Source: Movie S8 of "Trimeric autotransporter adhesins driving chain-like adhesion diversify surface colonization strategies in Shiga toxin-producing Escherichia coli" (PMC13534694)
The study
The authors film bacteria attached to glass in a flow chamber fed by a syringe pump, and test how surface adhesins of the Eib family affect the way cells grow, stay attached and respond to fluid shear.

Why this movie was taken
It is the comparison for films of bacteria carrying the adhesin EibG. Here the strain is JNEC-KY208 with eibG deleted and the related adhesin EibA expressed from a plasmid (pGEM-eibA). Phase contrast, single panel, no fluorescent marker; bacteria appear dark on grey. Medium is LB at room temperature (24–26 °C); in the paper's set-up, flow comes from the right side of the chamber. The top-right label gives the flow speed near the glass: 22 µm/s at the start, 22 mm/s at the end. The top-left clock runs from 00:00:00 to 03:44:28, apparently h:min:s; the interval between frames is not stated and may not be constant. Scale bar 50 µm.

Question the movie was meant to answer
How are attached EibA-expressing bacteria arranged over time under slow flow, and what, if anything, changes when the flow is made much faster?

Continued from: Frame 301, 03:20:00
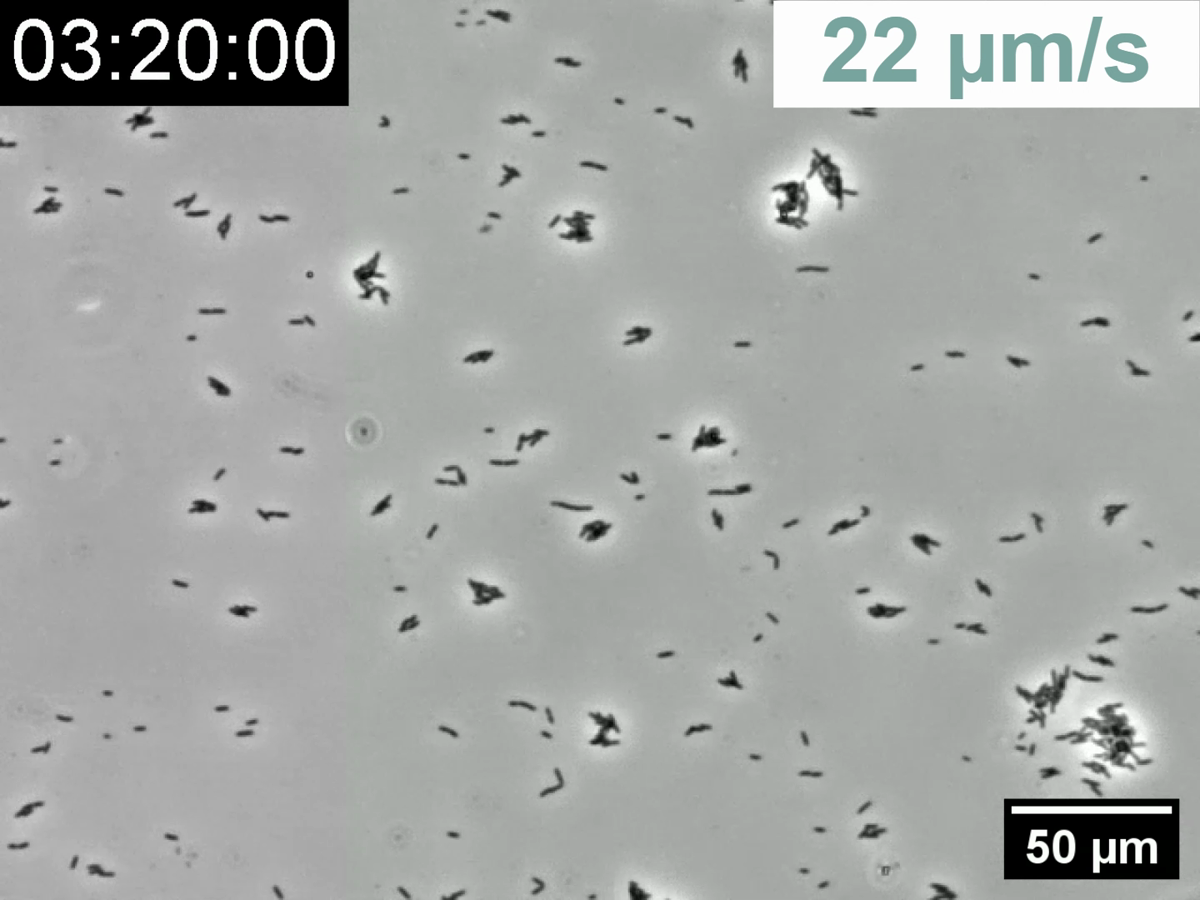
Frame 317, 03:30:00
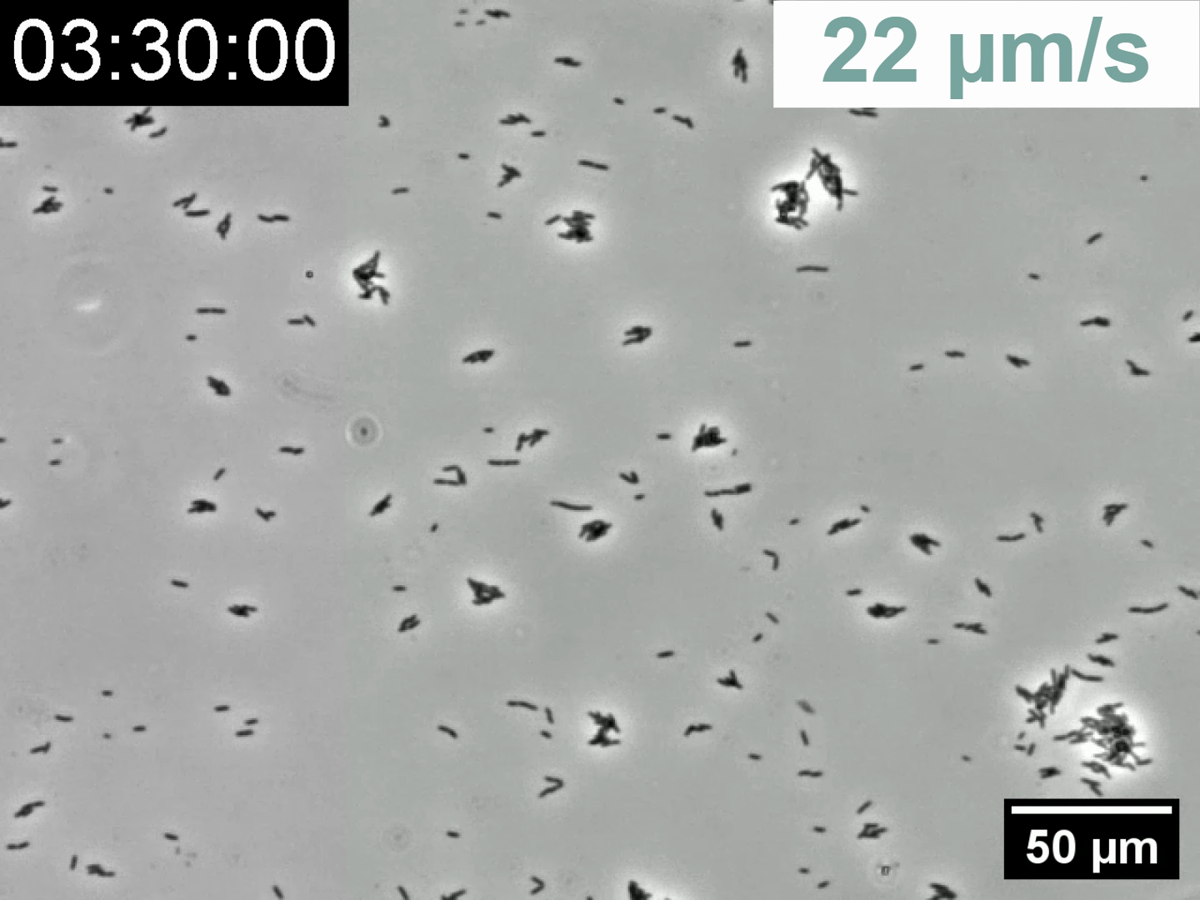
The population stays in slow turnover, and the new losses weaken my weather-vane idea. Among the small groups at the upper, downstream side of the field, one rod shortens by half between 03:28 and 03:30 and keeps its downstream half. The bent chain beside a group further down loses its upstream arm by 03:28, leaving a small V. Two other rods, one left of centre and one right of centre, keep their upstream ends. Which daughter leaves therefore probably depends mostly on where surface contacts happen to lie, with at best a weak flow bias.

The hooked rod right of centre is now a short single cell, which supports the reading that it had folded at a division site and then released one daughter. Below the centre, a bent rod closes into a narrow V, as hinged daughters would if they turned toward each other, although drag could also swing a loosely held arm.

Two rods seen at single time points are gone by 03:30, and a faint new rod is untested. The clusters persist without visible recruitment.

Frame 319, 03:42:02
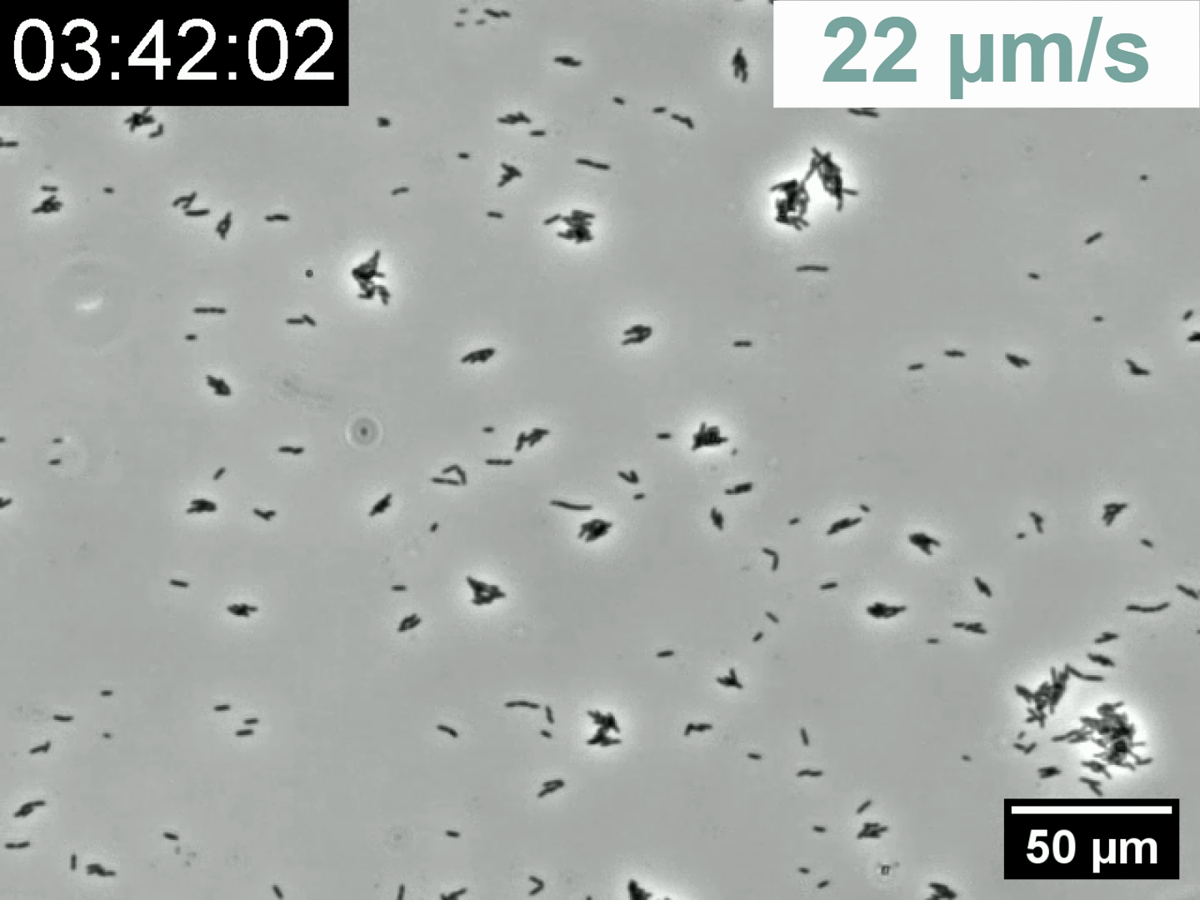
The attached population ends its slow-flow baseline still in slow turnover: cells grow in place, single daughters leave, and most of the cluster framework holds. No frames cover the 12 minutes since 03:30, so order and speed within this gap are unknown. Three elongated rods or pairs keep only their upstream part: one just below the compact cluster right of centre, one downstream of the small fork toward the right, and a doublet near the upper left. A rod left of centre shortens at its upstream end. A weak flow bias therefore remains plausible, though local surface contacts probably still decide most losses. The largest loss is a compact little group near the upstream edge, which is reduced to one short cell; gentle flow can therefore strip a small group as well as a single.

Retained daughters can also fold or stay in line. The narrow V below mid-field has closed into a side-by-side doublet, while a segmented rod at upper left lengthens slightly and remains end to end. One rod disappears as a similar one appears about 9 µm downstream, so it may have slid or been replaced.

The larger clusters show neither clear recruitment nor break-up, leaving small, scattered groups whose bonds have been tested only by gentle shear.

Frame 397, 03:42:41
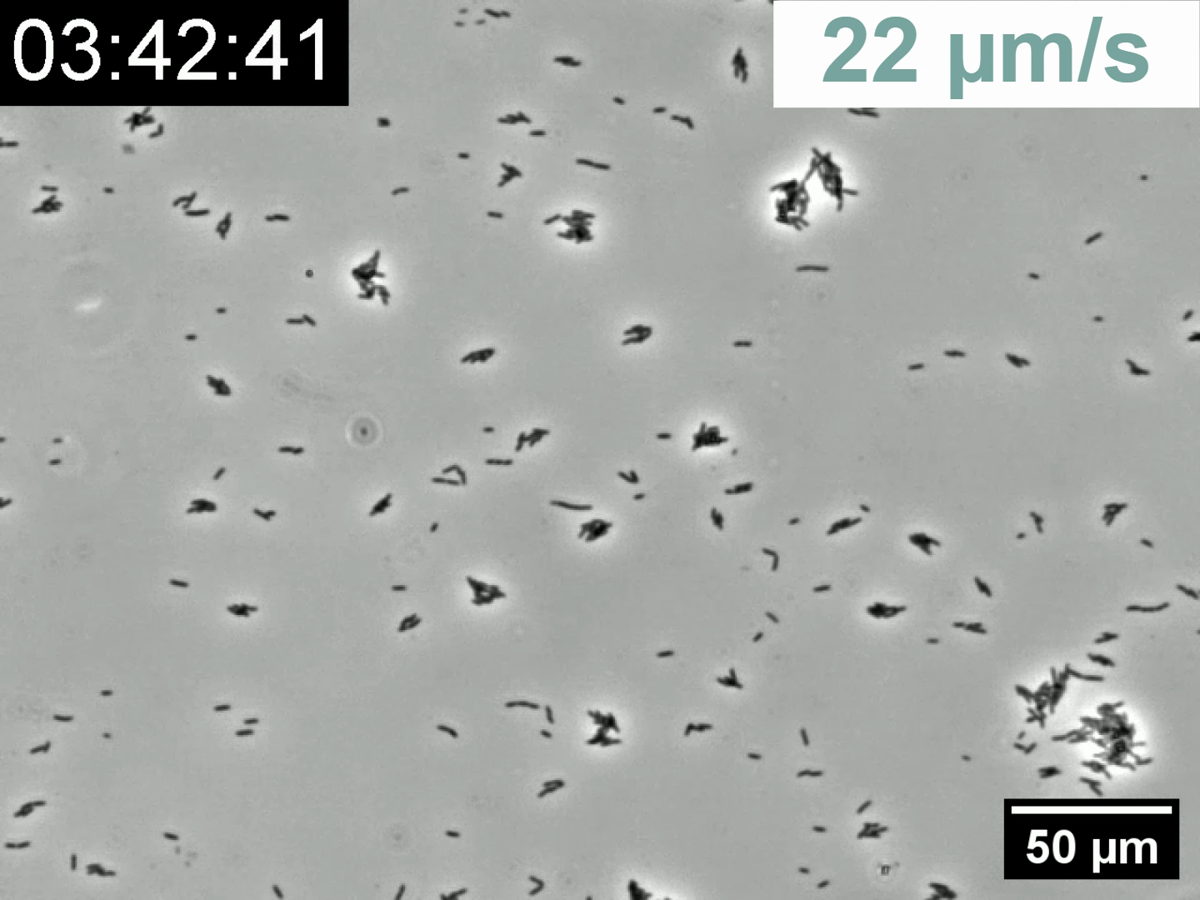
The bacteria show how a daughter chain ends under slow flow: the segmented end-to-end rod at upper left, until now retained, breaks. It is whole at 03:42:21. One second later its short upstream cell sits unmoved while the rest drifts about 15 µm downstream as a still-joined pair, and it is then gone. That distance fits the 22 µm/s stream. The upstream cell was therefore the anchor, and the junction beside it gave way while the next one held, probably because its septum had finished first. If EibA was present at those two poles, it did not keep them together. The break adds one more case to the weak downstream bias in losses.

One short rod below the right of centre creeps about 2 µm farther downstream, perhaps sliding or pivoting on a loose contact. A faint blurred cell below the small group at upper left is probably drifting past. All clusters are otherwise unchanged, still under gentle shear only.

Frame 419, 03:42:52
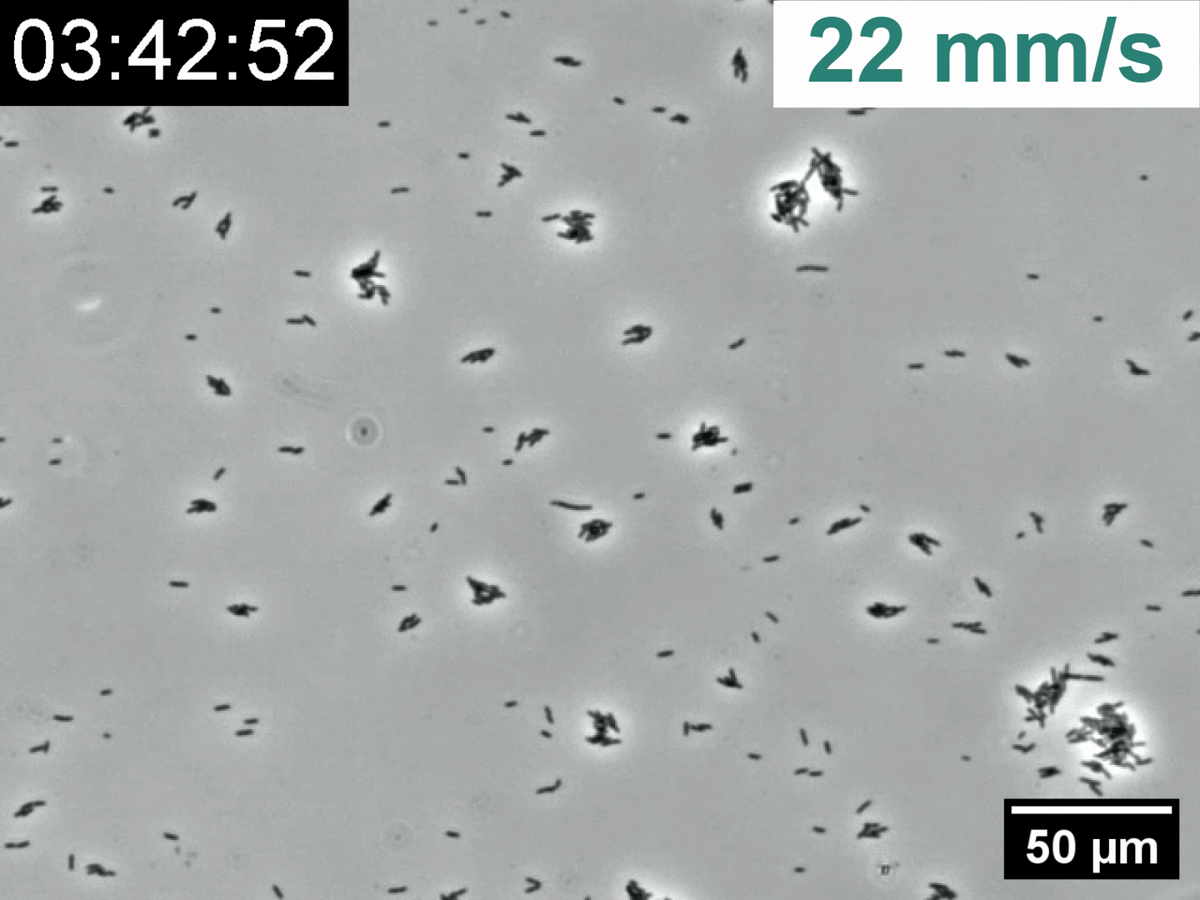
The bacteria meet the fast flow, and the thousandfold jump begins to sort them by how they are held. Just before it, at 03:42:46, a new cell lands a few micrometres from the rod lying across the flow and holds still from one second to the next, so a bond can form within a second. Little else changes until 03:42:50; then within two seconds several weakly bound cells vanish, including singles toward the upstream edge, a small V near the centre and rods at upper left. Other sites lose one part: the long upstream-side rod becomes short, and the open triangular group loses its outer arm. Such simultaneous losses are probably forced by shear, not the earlier slow turnover.

Other cells stay but pivot. A cell seen end-on as a dot beside the upper-left cluster now lies flat, extending downstream, as expected if it was held mainly near one pole. The hooked rod right of centre loses about half its area, and what remains lies nearly along the flow, so one arm was torn away.

Most singles and all large clusters are still present at this moment, with only edge adjustments. The bonds that hold, probably several per cell and partly EibA, have faced fast flow for only about two seconds; an EibA-free control is needed to apportion credit.

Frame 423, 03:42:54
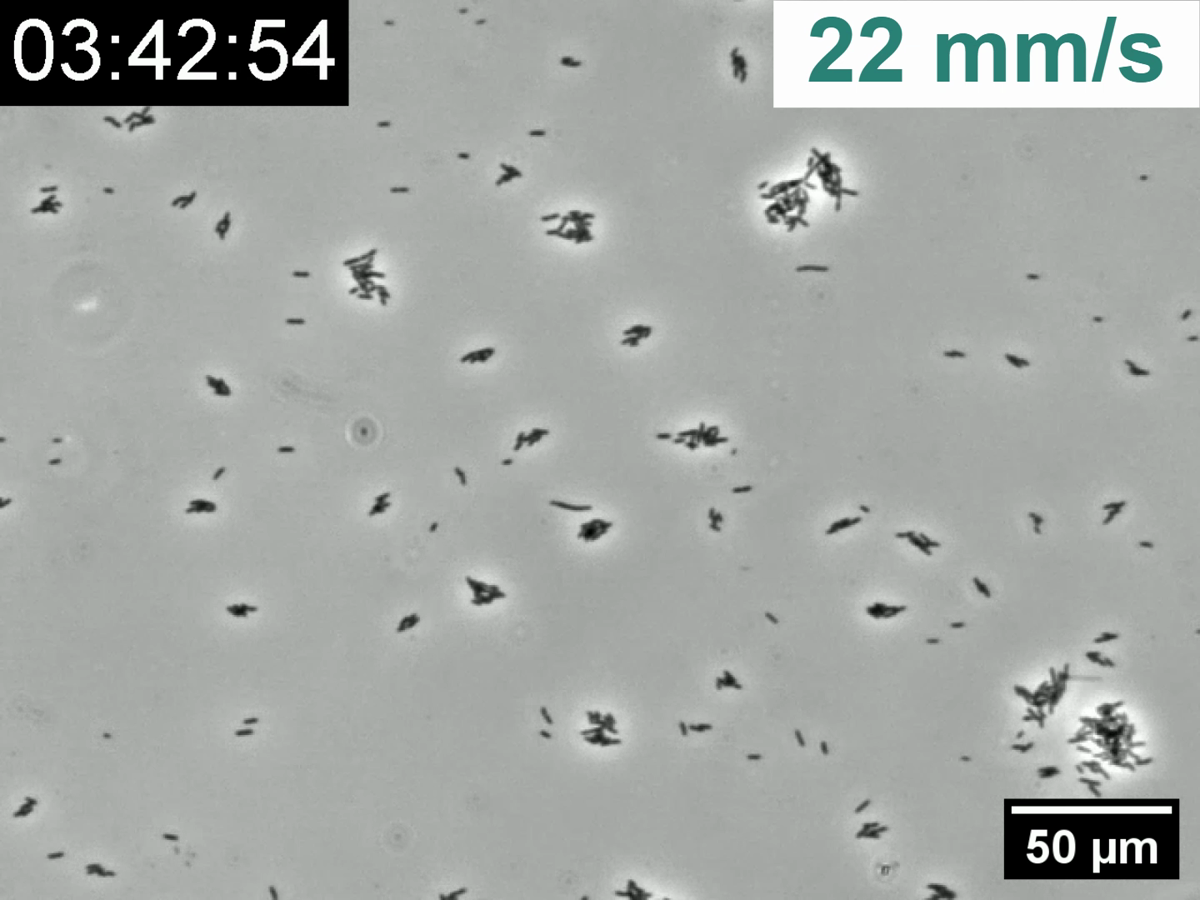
The fast flow is now stripping away weakly held bacteria and flattening those still tethered in clusters. Within two seconds about 40 of the 147 separate cells and groups present before the jump vanish, mostly singles and small pairs. Some groups keep only part of themselves: what remained of the open triangular group near the centre loses its downstream arm, and two pairs farther downstream become single rods. Losses spread over several seconds would fit bonds with different lifetimes under force, or flow that is still ramping up.

Clusters mostly stay but rearrange. The compact group right of centre stretches several micrometres downstream, while the dark core of the upper-left cluster opens into separate rods; the downstream half of the upper large aggregate also splays. Probably stacked or tilted cells are tipping onto the glass while their contacts hold. Cell–cell bonds and anchored neighbours, perhaps partly through EibA, could explain this. A rod projecting upstream from the lower-right aggregate fades to a ghost, probably as it leaves.

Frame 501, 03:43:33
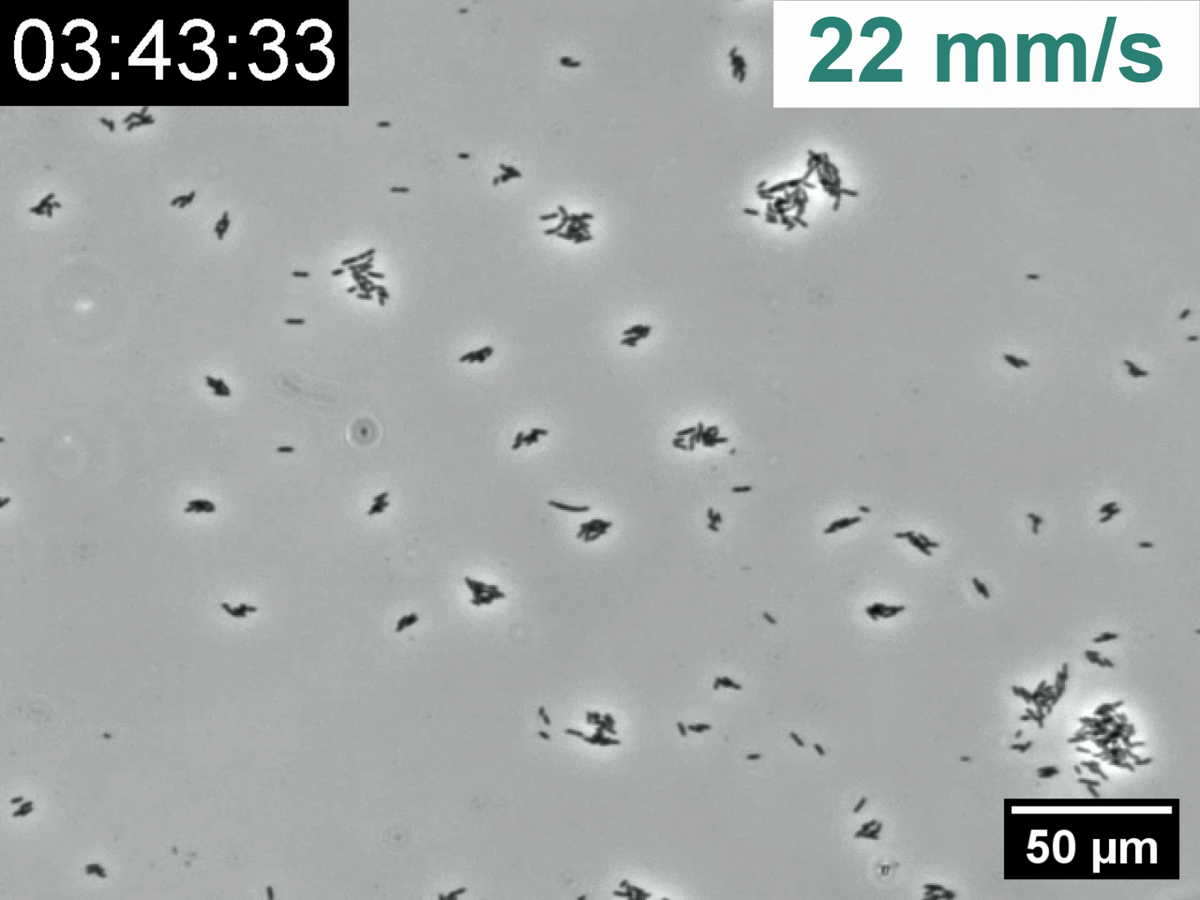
The fast flow has largely finished removing its weakest-held bacteria, and those left detach much more slowly. Of about 70 cells and groups lost so far, nearly 60 went in the first eight seconds, mainly singles and small pairs. A long rod below the upper large aggregate goes by 03:43:07, and two shorter ones left of centre by 03:43:20. This front-loaded curve fits mixed bond strengths, with weak attachments failing first. Length alone does not decide it: an even longer rod beside the central compact group stays.

Clusters keep their sites but keep yielding at their edges. The stretched group right of centre now reaches almost to a single rod that had long held just downstream of it, and that rod leaves at 03:43:07, while the group's own cells hold. In the upper large aggregate, a cell shifts about 4 µm downstream near 03:43:08 and then holds, probably on a new or remaining contact. The upper-left cluster releases a cell that likewise stops a few micrometres downstream, and several small groups lose or shift an arm. Multiple surface anchors and cell–cell contacts, perhaps partly EibA-mediated, probably share the drag.

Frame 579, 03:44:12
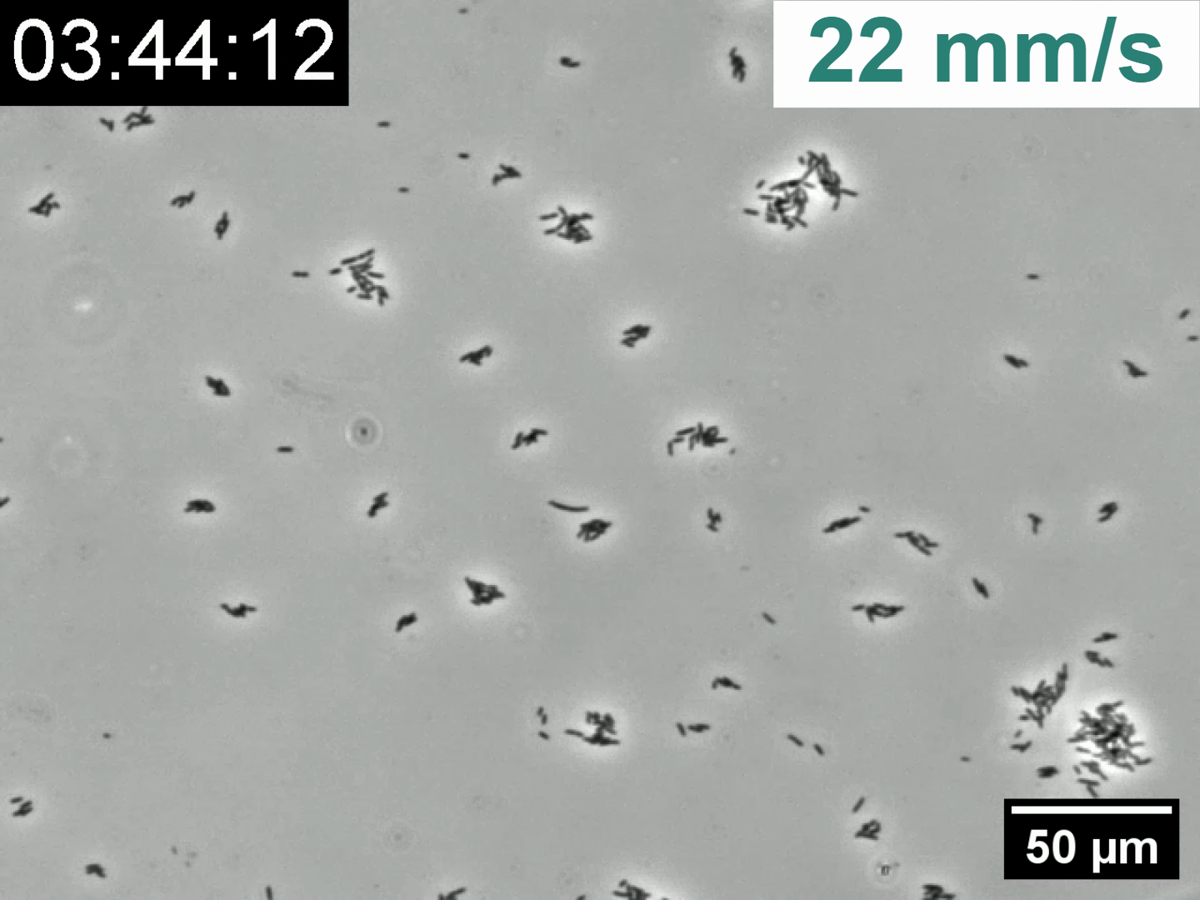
The fast flow now removes bacteria only rarely, and the attached population is approaching a shear-resistant remainder. Four isolated rods that survived the first 40 seconds disappear: one below mid-field near 03:43:36, one below the central compact group and one below the upper-left cluster between 03:43:46 and 03:43:53, and one toward the upstream side near 03:44:07. A rod near the top becomes half as long, keeping its upstream part, probably by releasing its downstream daughter. Such late losses fit bonds that fail by chance under steady force.

Clusters yield by rearranging rather than leaving. Between 03:43:39 and 03:43:46, the compact group beyond the right of centre opens several micrometres downstream, and the central group's downstream cells swing into a hanging arm; both shapes then hold. Probably a few contacts gave way and the cells were caught by remaining sister or glass anchors, perhaps partly EibA. The large aggregates stay put with only small edge changes, but the lone curved rod beside the central pair also persists, so cluster membership is not required for strong attachment.

